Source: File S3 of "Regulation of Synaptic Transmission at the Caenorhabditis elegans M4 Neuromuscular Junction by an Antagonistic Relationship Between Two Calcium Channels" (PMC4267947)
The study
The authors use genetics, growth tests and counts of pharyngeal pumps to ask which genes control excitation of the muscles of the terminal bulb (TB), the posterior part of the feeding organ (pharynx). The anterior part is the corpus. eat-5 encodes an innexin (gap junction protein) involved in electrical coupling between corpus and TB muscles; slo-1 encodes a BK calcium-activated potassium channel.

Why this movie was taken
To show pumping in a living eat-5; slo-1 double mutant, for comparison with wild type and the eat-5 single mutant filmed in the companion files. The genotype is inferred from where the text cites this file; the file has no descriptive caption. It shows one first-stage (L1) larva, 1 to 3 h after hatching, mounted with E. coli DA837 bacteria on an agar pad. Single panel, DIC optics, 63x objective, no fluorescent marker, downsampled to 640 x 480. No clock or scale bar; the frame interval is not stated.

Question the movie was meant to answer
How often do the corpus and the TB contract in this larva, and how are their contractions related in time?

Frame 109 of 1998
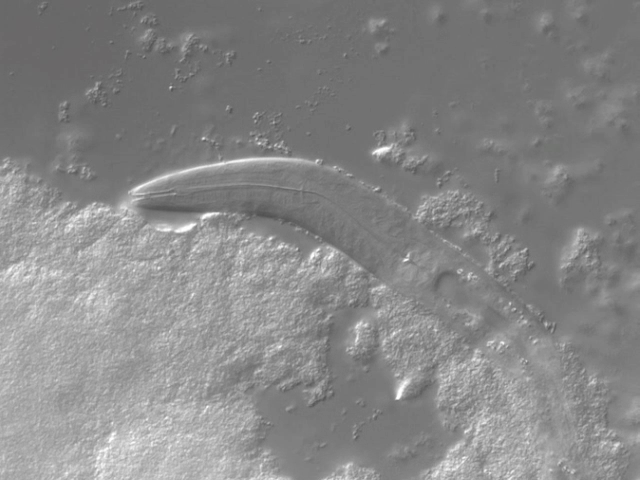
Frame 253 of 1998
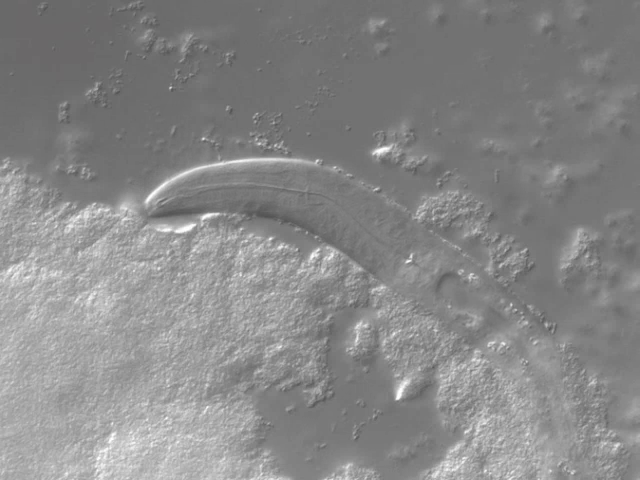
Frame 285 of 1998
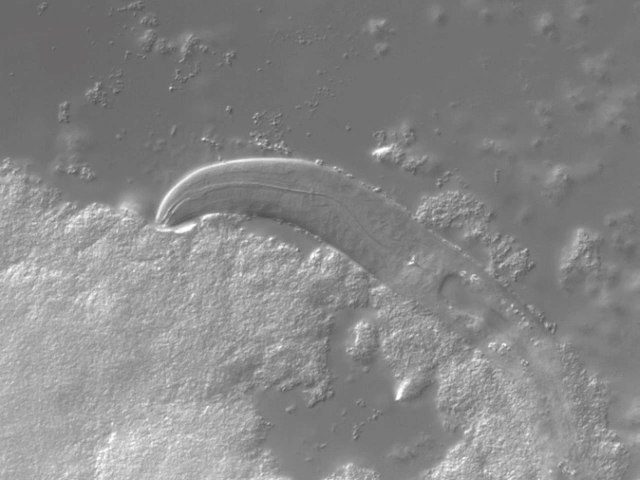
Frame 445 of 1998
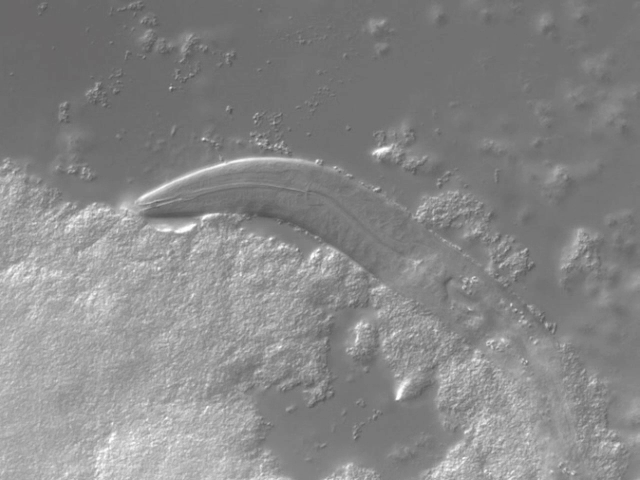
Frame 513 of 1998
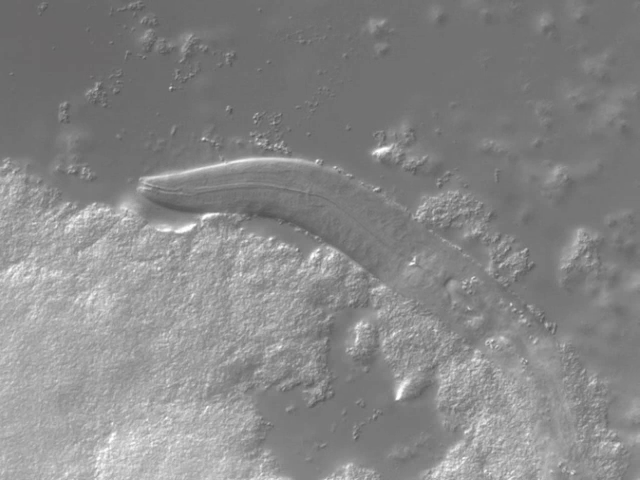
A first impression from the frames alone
TB rate stays roughly steady while corpus rate changes several-fold. Between about 489 and 1270 the notes log about 25 corpus openings and 9 TB contractions (one per about 87 frames). From about 1560 to the end they log only one or two corpus openings, but still 3 TB contractions plus one inferred (one per about 110 frames). From 109 to 253 there are 2 TB contractions and no clear corpus opening. If the TB were only a leaky follower of the corpus, its rate should have dropped with the corpus. A separate slow drive to the TB and isthmus, with M4 as a candidate, would fit. Missed weak corpus openings in the sparse epochs are the main alternative.

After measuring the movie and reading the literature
Rear pharynx contracts only together with the front
In one double-mutant larva all 21 contractions of the back of the feeding organ came together with a front contraction, four of them too weak to see easily, so the back was not running on a separate rhythm; which part triggers the other is not resolved.

Two things come first. Only every fourth frame was available, so I cannot say which region moves first; and in one event (905), possibly three (also 1205 and 1345), the grinder moved a sample before the corpus clearly did. M4 cannot be tested in this movie.

The first reader saw the terminal bulb (TB) keep its pace while the corpus slowed several-fold, and proposed a separate slow drive. The TB counts hold: 21 contractions in all, 9 in frames 489-1270, 4 after 1560 and 2 in 109-253. The busy-epoch corpus count, 25, is also right. The sparse epochs are not: after 1560 there are eight corpus openings, two weak, and between 109 and 253 two weak ones. The corpus slows 1.75-fold (p about 0.22) and the TB 1.26-fold. This cannot support independence.

Timing is the direct test. All 21 TB contractions have a corpus opening 4-12 frames before the isthmus half-opens; shifted records give about 6 and at most 12. Without the four weak openings it is 17 of 21; adding every ambiguous spike leaves the contrast at 21 against 12. A blind detector gives 15 of 21 against 10. Two early detectors contaminated by body movement or side-lobes showed no useful separation. The weak openings are strongest in the anterior corpus and reverse within a sample, unlike TB pull, though two are no larger than some head-movement noise.

The TB joins a corpus opening mainly after a pause: 0 of 15 at 22 frames or less, 13 of 15 beyond 44; 1 of 20 and 11 of 13 with ambiguous spikes counted. A slower corpus would then lose fewer TB contractions, which can produce the reader's pattern. In eat-5 all four TB contractions are also joint and follow longer-than-median intervals.

So what is seen, in one larva, is joint contraction with an interval dependence. What is inferred is a corpus or shared trigger with a recovery time. A TB-led event that recruits the corpus remains possible (0.25).

The source paper already proposes M4 as an 'independent source of excitation' but its five figures plot no timing. M4-driven isthmus peristalsis is known always to follow a pump, and the isthmus opened after every TB contraction here, so pump-gated M4 output fits; residual coupling also fits. What remains new is the coincidence count and interval dependence, unless the 2006 paper, which I could not read, has them. Full-rate frames and M4 ablation would decide.

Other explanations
1. Separate slow TB drive, unrelated to the corpus (first reader). For: TB rate differs little between epochs (9 vs 4 events). Against: 21/21 joint (17/21 without weak openings) versus shift maximum 12. Likelihood 0.06.

2. Independent TB or M4 drive that recruits the corpus each time. For: grinder moves a sample early at 905 and possibly 1205 and 1345, and no event is clearly corpus-first. Against: TB never (or once, depending on the event list) fires within 22 frames of a corpus opening, so the corpus or a shared trigger appears to set when it can fire; 28 of 49 corpus openings are alone. Not excluded. Likelihood 0.25; needs full-rate frames.

3. Weak corpus openings are pull from the TB. For: all four occur at TB contractions and two are small relative to head-movement noise. Against: they are largest in the anterior corpus and the anterior signal is mostly gone in the next sample, when grinder displacement is maximal. Likelihood 0.15; 17/21 would remain.

4. Focus, drift or compression artefact. Stage drift <=0.25 px; a focus jump blurs 1609, but 1605 and 1613-1625 show a TB event. Likelihood 0.03.

5. The corpus slowdown itself is chance: p about 0.22. Likely enough that the epoch contrast needs no explanation.

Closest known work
Nearest opened paper: PMC4267947 (source). Same: the TB skips most corpus contractions in eat-5, and M4 is proposed as an added TB exciter in eat-5; slo-1. Differs: only mean TB rates, no timing. Left as new: in its File S3, 21 of 21 TB contractions are joint with a corpus opening and their occurrence depends on the preceding corpus interval.

PMC6499512, Kozlova 2019 (passages opened). Same: M4-driven isthmus peristalsis is infrequent and occurs 'always following a pump'. Differs: peristalsis, not TB contraction; not eat-5 or slo-1.

PMC4791602, Trojanowski 2016 (passages opened). Same: corpus and TB contract almost together; peristalsis follows about one pump in four. Differs: coupling intact.

Not read: Chiang 2006 and Avery 1993 (cited by the source; searches did not return them) and Starich 1996 (PMC2120886, not in the open collection). Any may describe this timing.

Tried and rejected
'TB follows the corpus': my first wording, withdrawn. Onset order is unresolved at 4-frame sampling and the grinder is early at 905 and perhaps 1205 and 1345.
Raw grinder-difference TB onsets: contaminated by body movement (245, 433, 477, 569, 617, 1801 wrong); gave 13/21 hits with null maximum 13, i.e. no locking beyond chance. Replaced by isthmus opening plus montage.
Template corpus score with +/-2-sample subtraction: side-lobes, 114 events, 19/21 versus null maximum 18; unusable.
Registered TB residual: motion-limited, no event above threshold.
Blind anterior spike detector: merged doublets (385 to 389), left 233, 389 and 1733 unpaired; still 15/21 versus maximum 10, or 13 with the wider 8-16 frame window.
Busy versus sparse TB share: 9/25 versus 4/8, not significant.
TB clock: intervals 36-188 frames, CV 0.48, not regular.
Rates per minute: frame rate unstated.

